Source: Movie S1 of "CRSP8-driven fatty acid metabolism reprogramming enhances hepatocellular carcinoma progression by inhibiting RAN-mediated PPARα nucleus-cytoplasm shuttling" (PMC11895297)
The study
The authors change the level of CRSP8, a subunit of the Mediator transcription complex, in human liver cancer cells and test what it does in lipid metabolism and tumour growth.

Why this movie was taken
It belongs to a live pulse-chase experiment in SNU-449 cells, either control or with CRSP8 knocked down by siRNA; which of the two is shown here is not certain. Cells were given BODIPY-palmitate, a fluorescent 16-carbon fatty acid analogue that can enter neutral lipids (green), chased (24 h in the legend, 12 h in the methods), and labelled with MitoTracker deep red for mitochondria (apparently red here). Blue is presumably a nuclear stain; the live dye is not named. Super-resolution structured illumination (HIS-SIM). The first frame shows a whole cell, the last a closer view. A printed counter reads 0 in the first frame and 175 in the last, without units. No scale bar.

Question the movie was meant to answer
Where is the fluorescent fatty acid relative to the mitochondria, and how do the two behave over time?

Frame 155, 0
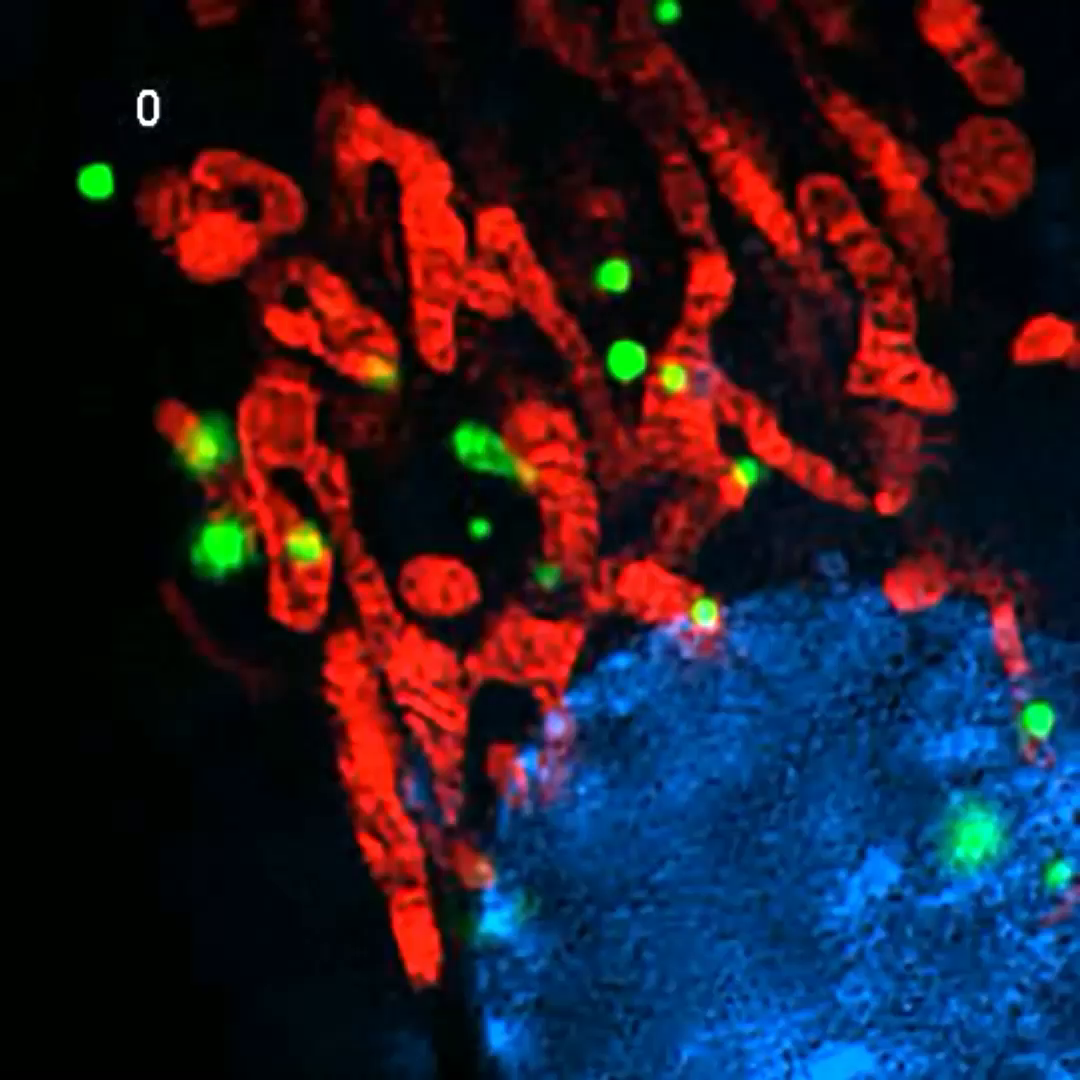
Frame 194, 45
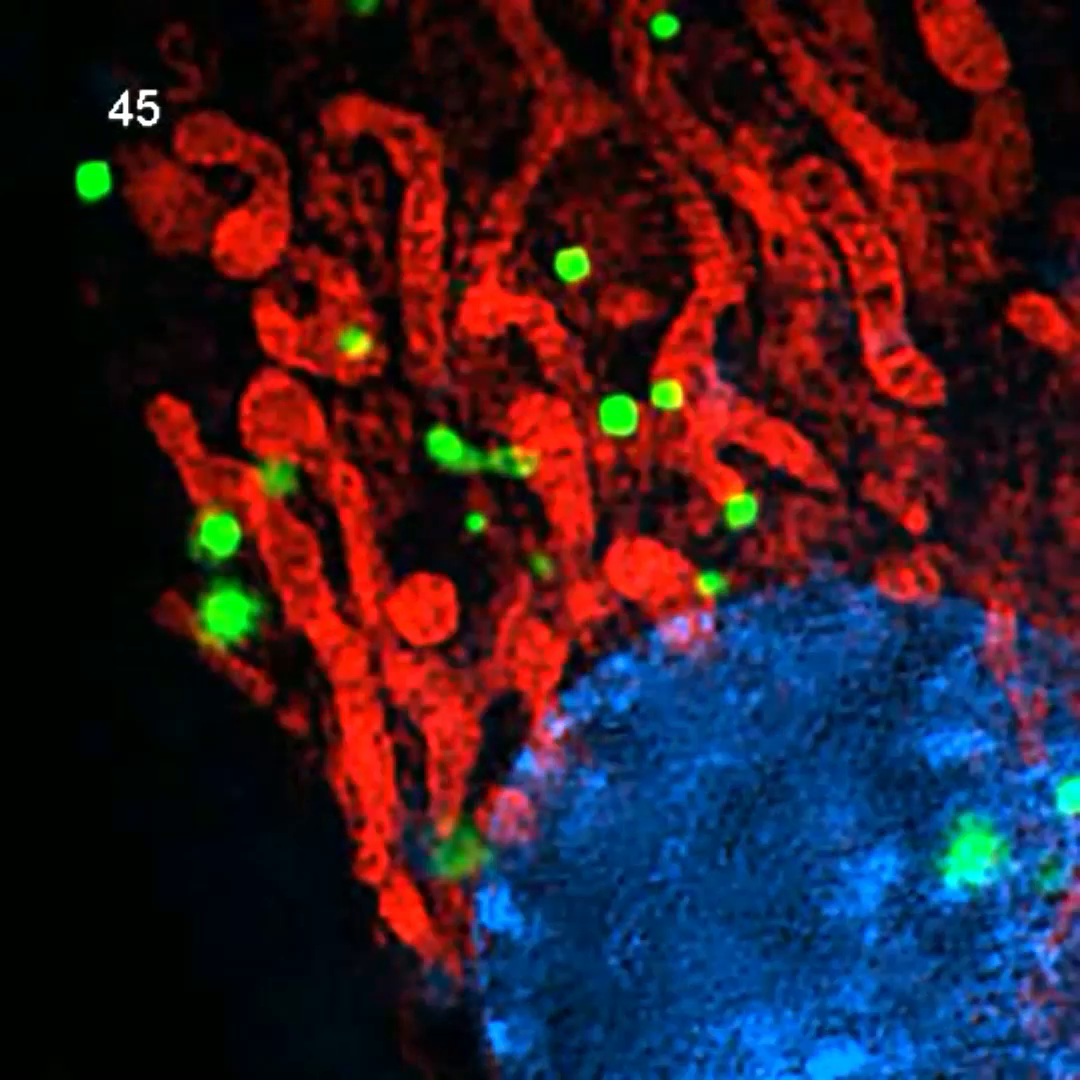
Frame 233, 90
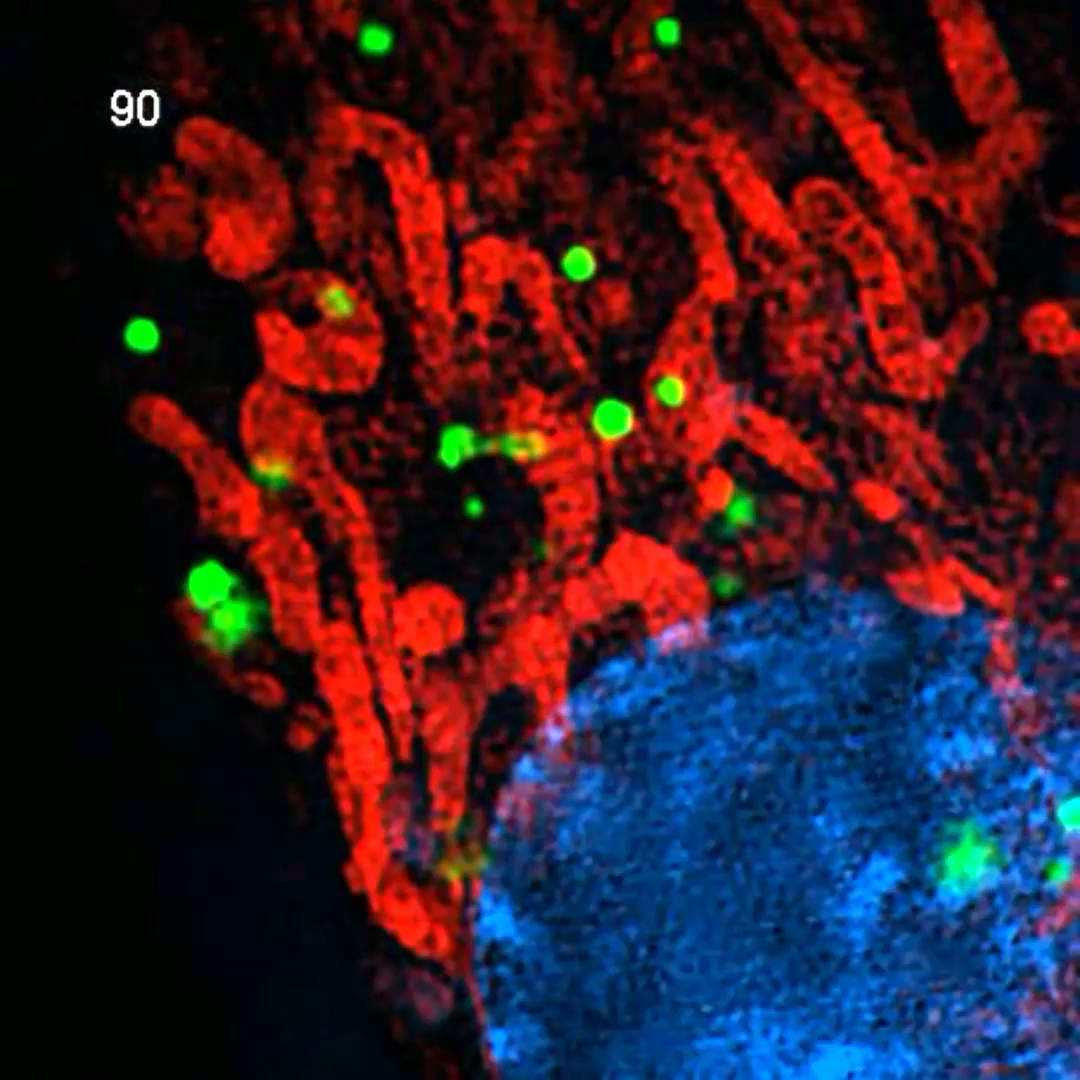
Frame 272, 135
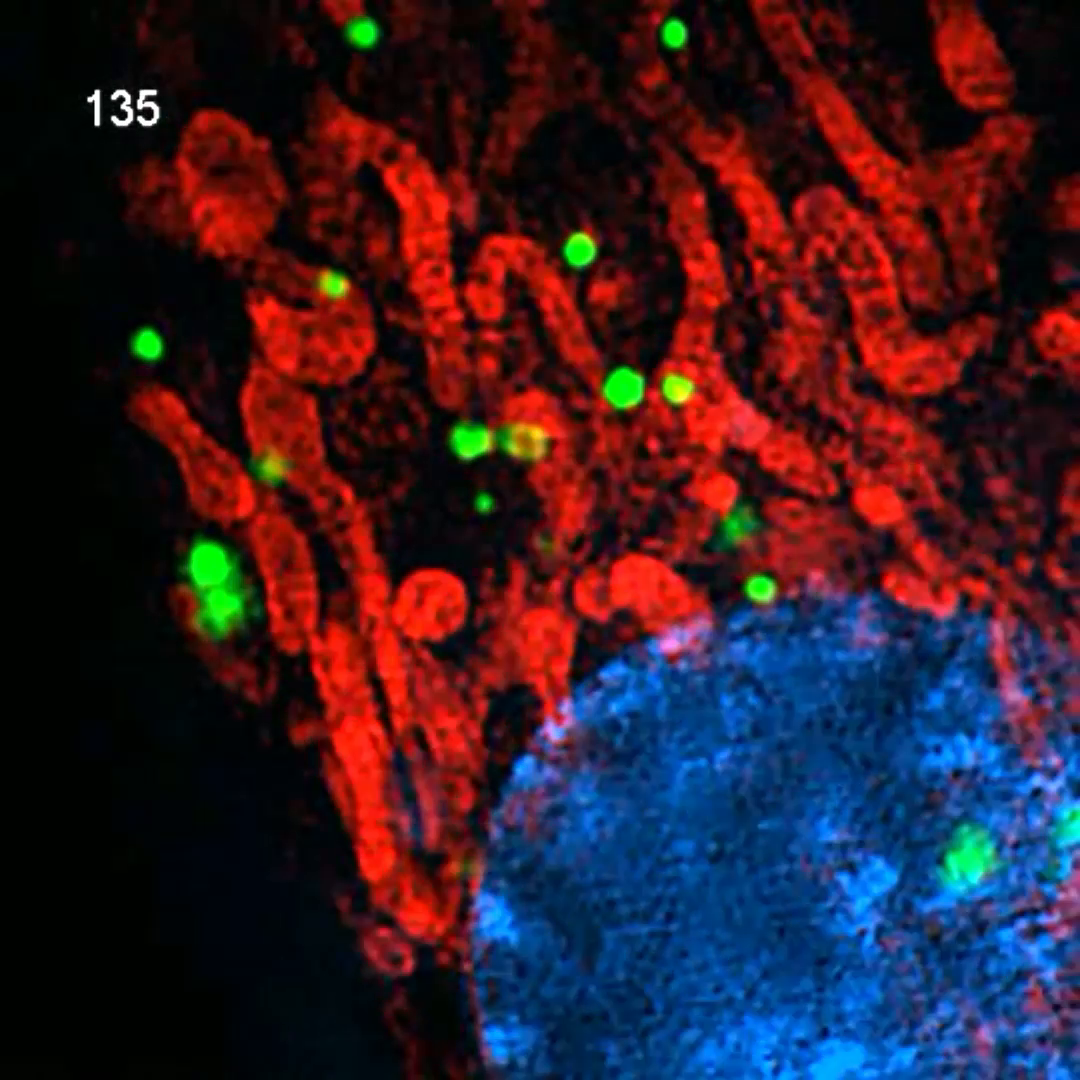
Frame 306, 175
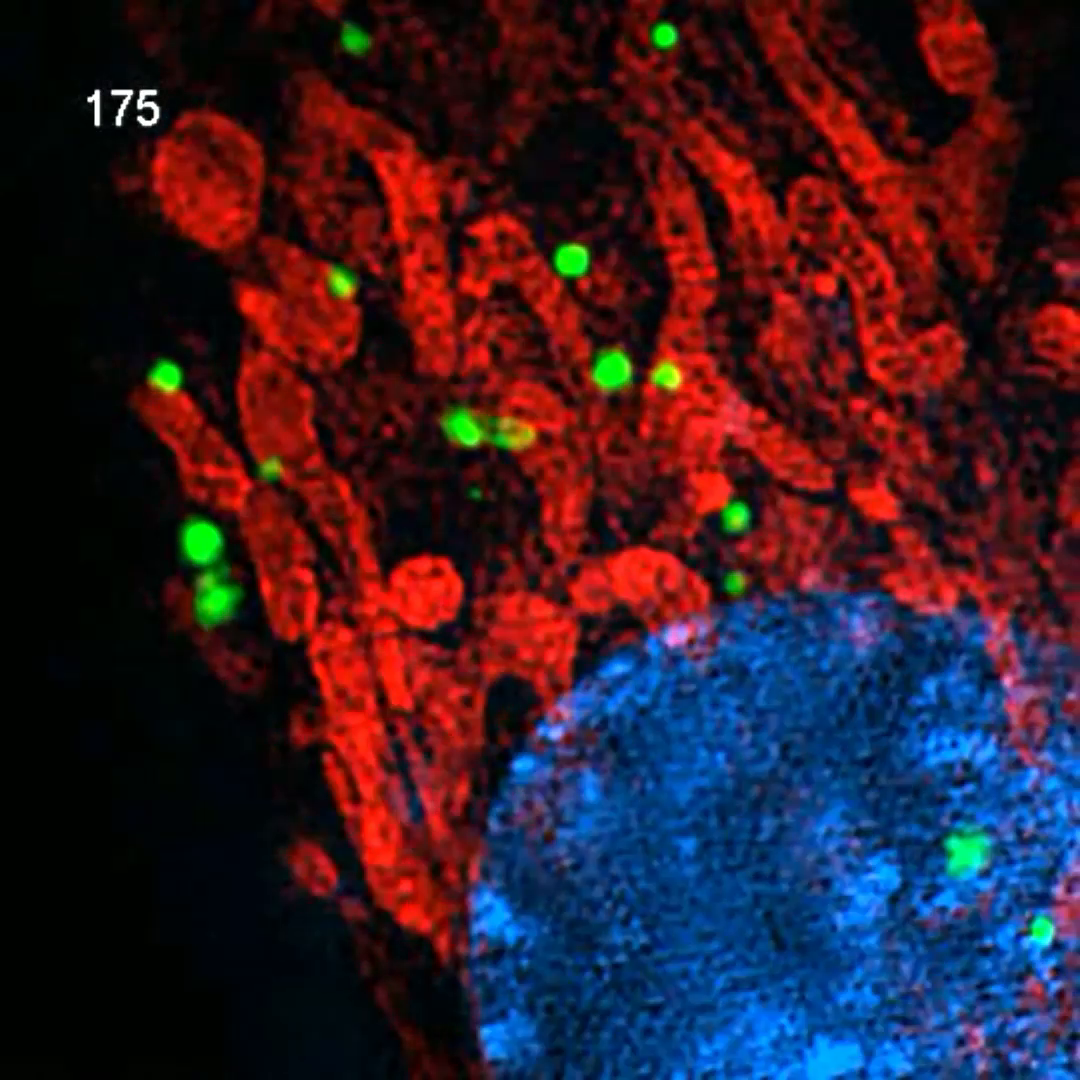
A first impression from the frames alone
A fatty acid store is drawn out from a fixed mitochondrial contact, holds its length, then shortens. Seen: a tapered BODIPY-palmitate store becomes a two-lobed body with a neck by clock 45, keeps its length to about 90-100, and shortens from about 110. One end stays at the same mitochondrion throughout. Known: surface tension keeps droplets round, while lysosomes and endosomes can tubulate under motor pull. Inference: the mitochondrion may anchor a fatty-acid-bearing tubule from a membrane-bound organelle. Two small linked droplets seen at changing tilt remain possible.

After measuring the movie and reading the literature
Dumbbell-shaped fatty acid body stretches, then shortens
In one liver cancer cell, one body carrying fluorescent fatty acid beside a mitochondrion becomes longer and dumbbell-shaped, with a solid end and a ring-like end, and then shortens, all within what is probably three minutes.

What would identify this body is missing: there is no lysosome, autophagosome or droplet-coat label, no z-stack and no microtubule perturbation. So the report concerns a shape change in one body, in one cell, seen once.

The change itself is there. Over 36 distinct time points, a tapered store of BODIPY-palmitate beside a mitochondrion becomes two-lobed, stays long and shortens. Length is 90-98 px at first, 120 px at clock 45, about 115 px on average from 45 to 90, and 98 px from 145 to 175, or roughly 1.3, 1.7, 1.6 and 1.4 µm by my scaling from Fig. 4K.

Three results weaken the first reader's account. The step at clock 10-15 comes with brightening of the body and of an unconnected dot, so focus probably contributes. The mitochondrial end is not fixed: it moves by 0.3-0.5 µm, moves during the stretch as well, and does most of the shortening. And constant volume is not shown, because area rises with length.

The ends differ. One is filled and saturated. The other, on the mitochondrial side, is ring-like at 20 of 20 time points from clock 80. The neck is clear at most times and narrows and widens again. Compared with one pair of separate droplets it is much brighter, but its weakest values, around clock 85 and 120-145, are close to the haze between a second, blurred pair. Two touching objects therefore remain possible. Sparse deconvolution could also sharpen a ring.

I favour one connected, deformable compartment, perhaps endolysosomal, at about 45%. The paper's separate evidence of lipophagy after CRSP8 knockdown, and a palmitate ring in another knockdown cell, make that plausible but do not test it here. Supplementary Material 1, one cell, shows no such body in its close-up.

The paper shows exactly this object. In Fig. 4K an arrow marks its mitochondrial side, and the line for the linescan crosses its ring-like lobe. The text presents it as colocalisation and as evidence of transfer to mitochondria; the passages read do not discuss its shape. The useful point is a caution: the exemplar is not an ordinary round store, and overlap in one plane does not show entry.

The nearest paper I opened describes lysosomal tubules that extend and retract; lysosomal handling of BODIPY-labelled lipid in liver-type cells is also known. What remains new is only this single palmitate-labelled example beside a mitochondrion.

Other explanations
1) A droplet touching a separate ring-like vesicle or lysosome, the two shifting relative to each other: about 25%. For: unlike lobes, splitting at threshold 100. Against: a bridge clearly visible at most other time points.
2) Two linked droplets or an elongated body at changing tilt or focus: about 20%. For: shared brightness jump at clock 10-15, changing axis angle, weak length-neck coupling, no z-stack. Against: the D1-D3 pair at similar gaps shows no bridge; the lobes differ; the neck narrows and widens (23, 13, 26 px).
3) Labelled ER or mitochondrial membrane, including the authors' transfer-to-mitochondria reading: about 10%. For: the hollow lobe overlaps MitoTracker later. Against: projected overlap does not show entry, and the lobe starts beside the mitochondrion.
Motor pulling is compatible with 1 or the best explanation, and untested.

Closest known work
Nearest opened: PMC11188082. Lysosomal tubules extend via JIP4 and retract via RILPL1/dynein. Same: reversible extension of an organelle. Differs: LRRK2 and lysosome damage, no fatty acid label, no mitochondrial contact.
PMC11124685 (opened): liver-type cells take droplets into endosomes and lysosomes; BODIPY C12 pulse-chase. Differs: no dumbbell dynamics beside a mitochondrion in the passages read.
PMC12642657 (opened): BODIPY C12 in LAMP1 vesicles; same difference.
PMC4446796 (opened): droplet-mitochondrion contacts on microtubules, mitochondria deformed around droplets; no droplet elongation in the passages read.
PMC10582609 (opened): droplet fission and fusion, reversible mitochondrial contacts; no persistent neck in the passages read.
PMC9527339 (opened): review of motor-driven droplet contacts.
PMC5670236, PMC8315056: abstracts only; SIM of lysosome- and droplet-mitochondrion contacts.
Left as new: only the description of one palmitate-labelled dumbbell with a hollow lobe changing length beside a mitochondrion.

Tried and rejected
Simple overlap of two ordinary droplets: made less likely, not excluded (D1-D3 valleys 1-18, but lower-left pair 36-97). Repeated frames: only 36 time points are independent. Bleaching: the body's sum does not fall steadily. Strictly fixed contact: rejected. Local mitochondrial drift by phase correlation: near-zero output, unusable, so sliding cannot be separated from joint drift. Signal moving between lobes: left share 0.69 to 0.57, but the left lobe is saturated; not used. Constant volume: not shown (area-length rho +0.67). Whole-cell elongation counts: 70 here and 69 in Supplementary Material 1, no difference, dominated by objects of a few pixels; they give no support for a difference between the movies. The first version of this report said the stretch came from the free end with the contact still; tracking for clock 15-45 does not support that.

